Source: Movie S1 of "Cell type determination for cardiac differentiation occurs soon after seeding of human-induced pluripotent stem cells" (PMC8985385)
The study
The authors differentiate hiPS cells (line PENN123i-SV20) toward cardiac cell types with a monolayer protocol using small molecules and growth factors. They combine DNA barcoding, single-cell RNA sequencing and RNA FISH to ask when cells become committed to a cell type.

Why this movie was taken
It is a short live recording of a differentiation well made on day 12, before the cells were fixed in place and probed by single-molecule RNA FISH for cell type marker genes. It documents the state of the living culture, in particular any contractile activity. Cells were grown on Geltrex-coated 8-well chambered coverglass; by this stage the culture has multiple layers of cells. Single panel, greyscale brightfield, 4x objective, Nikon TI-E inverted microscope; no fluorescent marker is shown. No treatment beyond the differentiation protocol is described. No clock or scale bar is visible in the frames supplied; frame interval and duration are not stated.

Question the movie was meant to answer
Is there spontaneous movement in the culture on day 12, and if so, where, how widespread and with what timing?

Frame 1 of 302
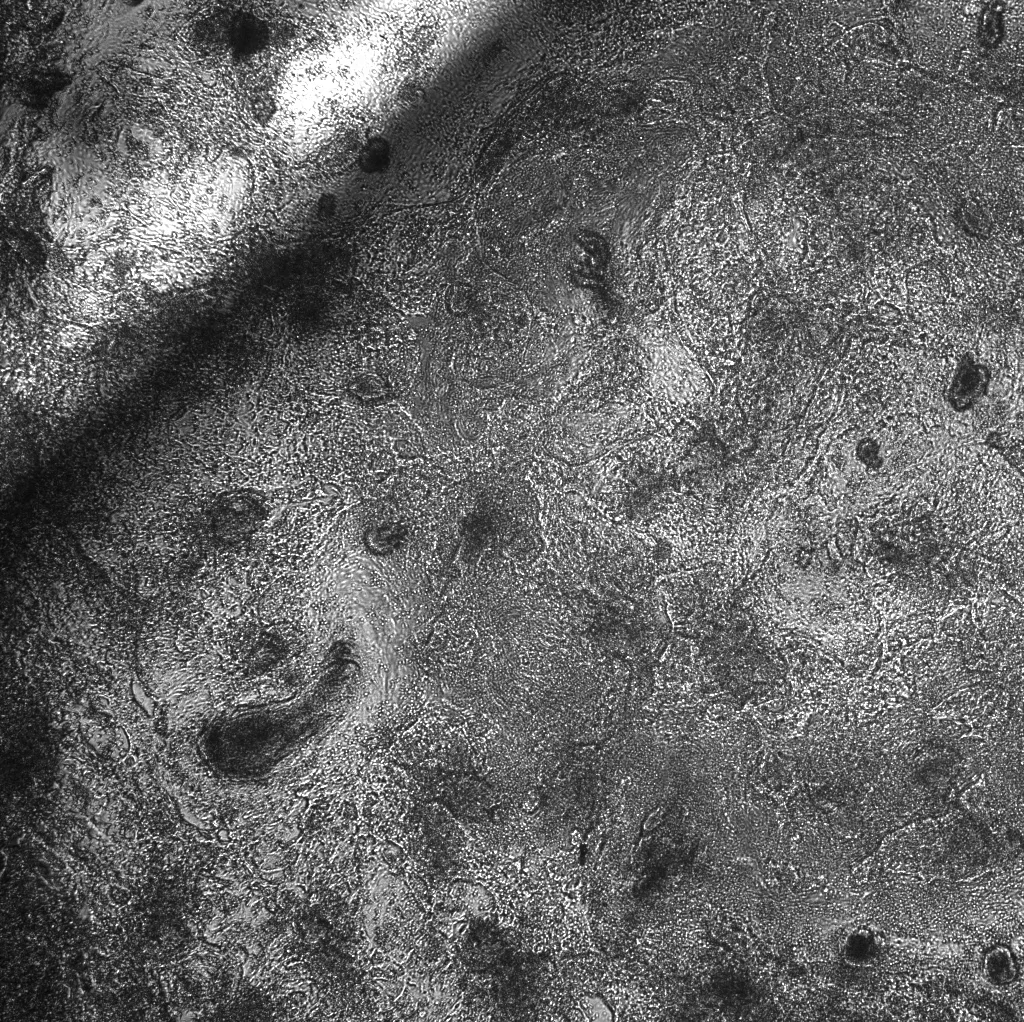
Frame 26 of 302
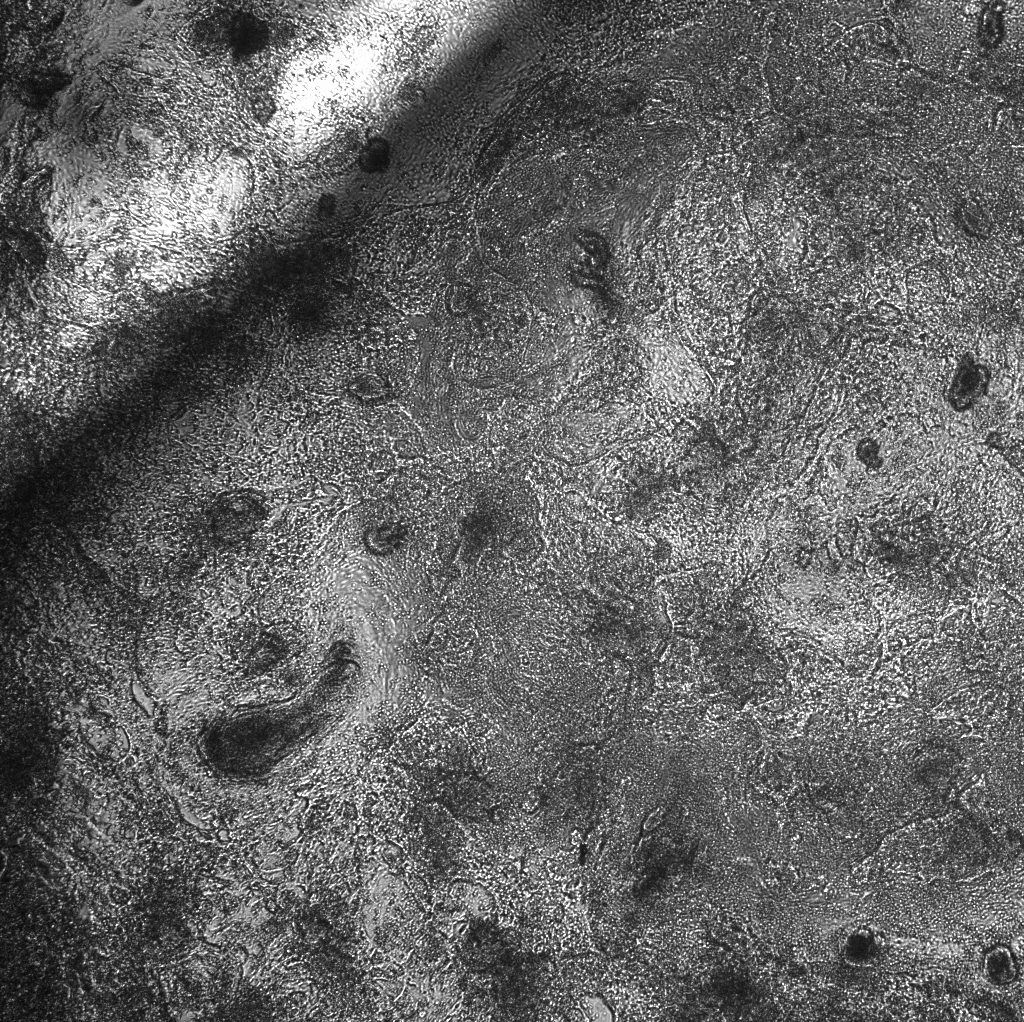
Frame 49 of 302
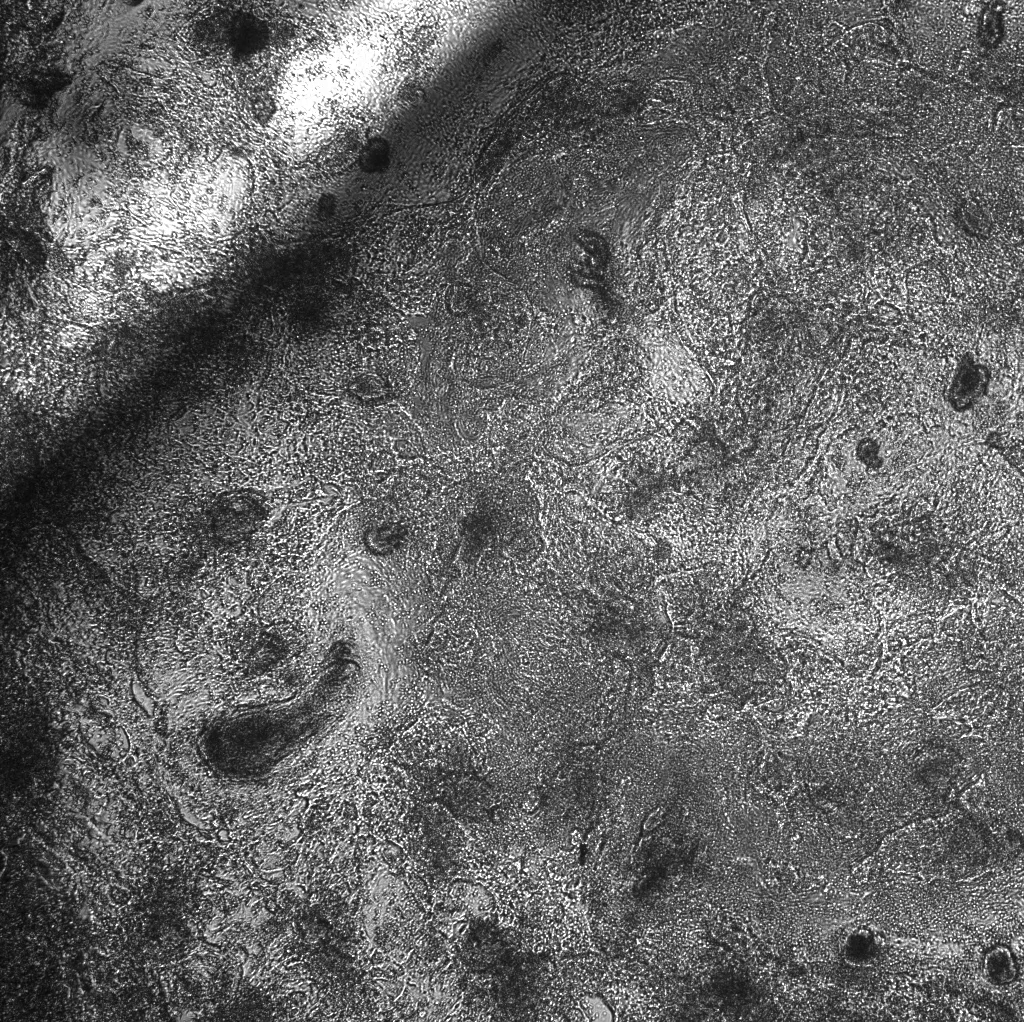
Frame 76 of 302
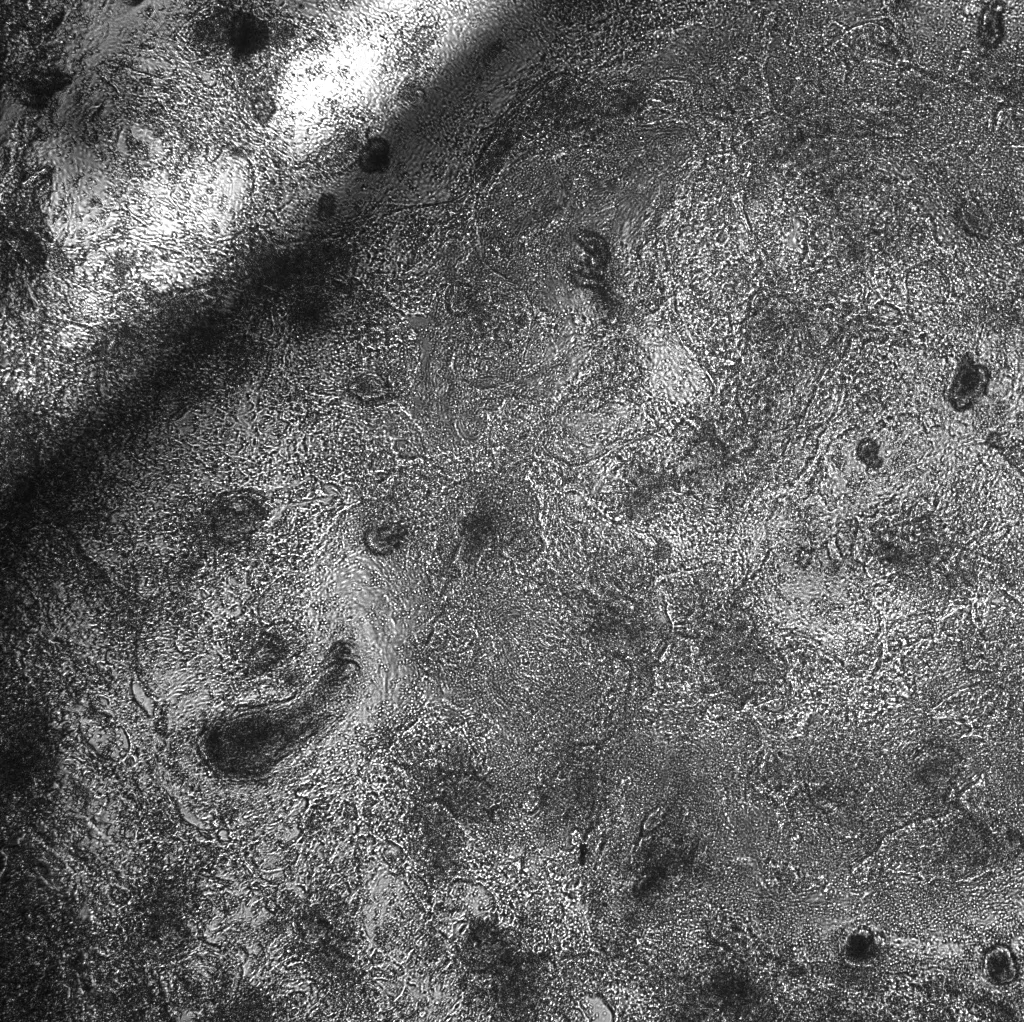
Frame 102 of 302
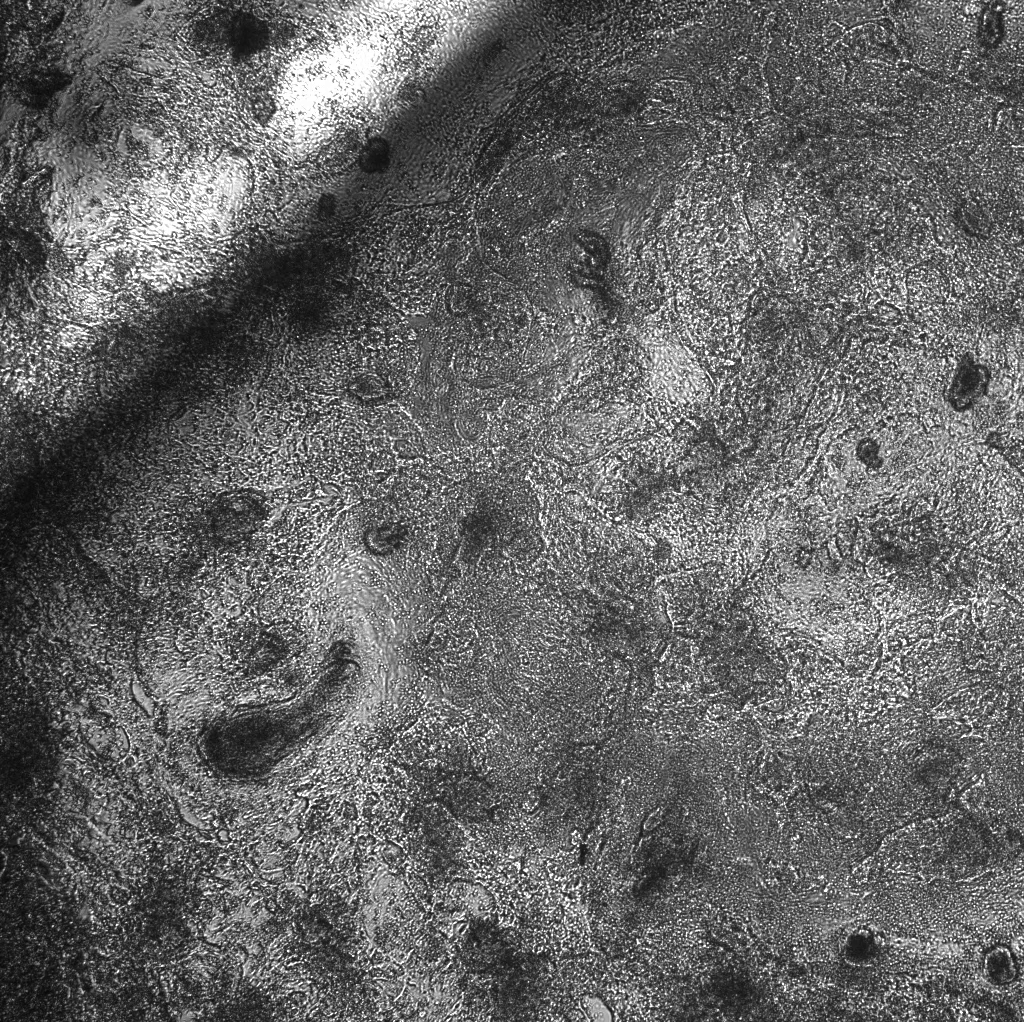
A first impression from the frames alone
The rhythm is probably irregular: the opening rest is too long for the one measured beat interval. Seen: beats begin near frames 99 and 208, 109 frames apart, and each takes about 40 frames to nearly recover. Calculated: at a steady 109-frame interval the previous beat would have started about 10 frames before the recording. Frame 1 would then match about frame 110, close to peak contraction, and recoil would be visible until about frame 30. The notes instead record stillness through frame 98. The interval before the first beat was therefore probably at least about 139 frames, more than a quarter longer than the measured one. This goes beyond the earlier statement that one interval cannot test regularity. Inference: the source may fire irregularly, an impulse may have failed to enter this field, or the culture may have been recovering from handling, cooling or illumination. A missed entry would be the most interesting case, because it would mean a weak bridge between the outside source and this tissue.

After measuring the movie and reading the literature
Beating heart-cell sheet did not keep steady time
In one short film of lab-grown human heart tissue, the unseen pause before the first beat must have been clearly longer than the one pause that was fully recorded, so the rhythm was uneven over those two intervals; uneven beating is ordinary for such tissue, and the film cannot tell why it happened.

What cannot be tested comes first. The film shows one field with two beats, hence one complete interval and one that can only be bounded. It has no timestamps, no electrical or calcium signal and no view of the beat's source, so the cause of any unevenness is untested.

The reader's core reasoning holds. The two contractions are near copies, 109 frames apart across the moving tissue, with the same spread and size. If the previous cycle had also lasted 109 frames, the movie would have opened near peak contraction and shown a large recoil for about 20 frames. It does not: in frames 1-10, 197 of 199 moving tiles show less than half of the predicted displacement, and the mean is 0.016 px where 0.409 px is expected. The same measurement recovers both beats. The earlier interval was longer than about 120-125 frames. The reader's figure of 139 is plausible but not firm.

The reader's proposed check for a slow recoil adds a detail. The tissue relaxes by about 4% of a full contraction over the first 50 frames, along the contraction direction in 133 of 199 tiles and at chance in the perpendicular direction, and the independently coded frames show it. Taken as a recoil tail, it dates the unseen beat to about 40-70 frames before recording, an interval of about 147-160 frames. Several results speak against trusting that date: the tile pattern of the decline does not match the tail after the first beat (r = 0.04), the two recorded tails differ, known late phases are misdated by about 11 frames, and the rest level shifts slightly between beats. Slow settling could explain it.

A single dropped beat from a steady source predicts 218 frames and a still opening. The decline makes this less likely but, given the mismatch, does not exclude it. Rate change after handling is equally open. The companion movie is near-regular, 63-66 frames over five beats, so the unevenness repeats in 0 of 1 other movies; whether both come from one well is not stated. No repeated frames were found before the last one.

The paper uses the clips only to show contraction; the passages, figures and supplement examined report no rate or regularity. Unequal spontaneous intervals are a quantified, standard property of human stem-cell cardiomyocytes. This is a sound but ordinary observation, useful mainly as a caution against quoting a beat rate from this clip.

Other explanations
1. Failed entry or one dropped beat (interval 218 frames): predicts a flat opening; an opening decline of about 6 null s.d. is seen, which counts against it, but the decline's pattern does not match the recorded tail (r = 0.04), so it may be settling and this rival survives. No leader-patch twitch stood out from the slow trend in frames 1-97 (largest excursion 0.027 against a peak of 0.606), which fits a block outside the field as well as no firing. Direct test, recording the source, cannot be run. About 12%.
2. Rate change after handling, cooling or illumination: one long interval followed by a shorter one fits; 0 of 1 companion movies shows such a trend, though its well and timing are not stated. Not separable from intrinsic variability; about 25%, counted inside the best explanation.
3. Slow creep causing the opening decline: still tiles show no matching drift, the rotated template is flat and late-rest change is only 0.003, but the rest level did move by 0.008 between beats and the spatial mismatch favours this rival. It would remove the dating and leave only the lower bound. About 35% for the decline; it does not affect the main finding.
4. Dropped, repeated or spliced opening frames: no repeats before frame 301 and the same codec pattern throughout. Dropped opening frames would make the true rest longer still. Uneven source timing cannot be tested without timestamps. About 3%.

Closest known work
Nearest opened: PMC6773847 (passages), beat rate variability of hESC- and hiPSC-cardiomyocytes on microelectrode arrays; it cites Mandel 2012, whose title states that these cells exhibit beat rate variability and power-law behaviour (that paper not opened). Same: unequal spontaneous intervals as a recognised property. Differs: electrical, many beats, drugs. 
PMC8178324 (passages): video interbeat intervals and their coefficient of variation in hES clusters (means 0.75-3.9 s). Same: video intervals and fluctuation. Differs: isolated clusters. 
PMC6403385 (passages): inter-beat interval scaling in hiPSC-CM aggregates. 
PMC8920264 (passages): pacemaker translocations in 2D stem-cell cardiomyocyte cultures; in this field both beats took the same path. 
PMC8346174 (passages): inter-beat interval ranges in LMNA-mutant and control iPSC-CMs. 
Left as new: only the fact about this clip. None of the passages read dates an unseen beat from a recoil tail, but that dating is not secure here.

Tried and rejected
Whole-frame difference against a rest reference: it fell steadily towards its own reference frames, so not used for the tail. Templates using rest frames gave correlated baselines; replaced by a rest-free template. Free-offset dating was unstable (jumps to 88); zero-offset dating is preferred and still errs by about 11 frames. Test of tail identity by spatial pattern came out against it (r = 0.04). An earlier statement that the interval was at least a quarter longer was dropped because 130-135 frames is not firmly excluded. Leader-patch twitch search: nothing clear. Positive controls: both beats recovered, known phases up to 30 dated within 6 frames, Movie S2 beats detected including one at frame 1.

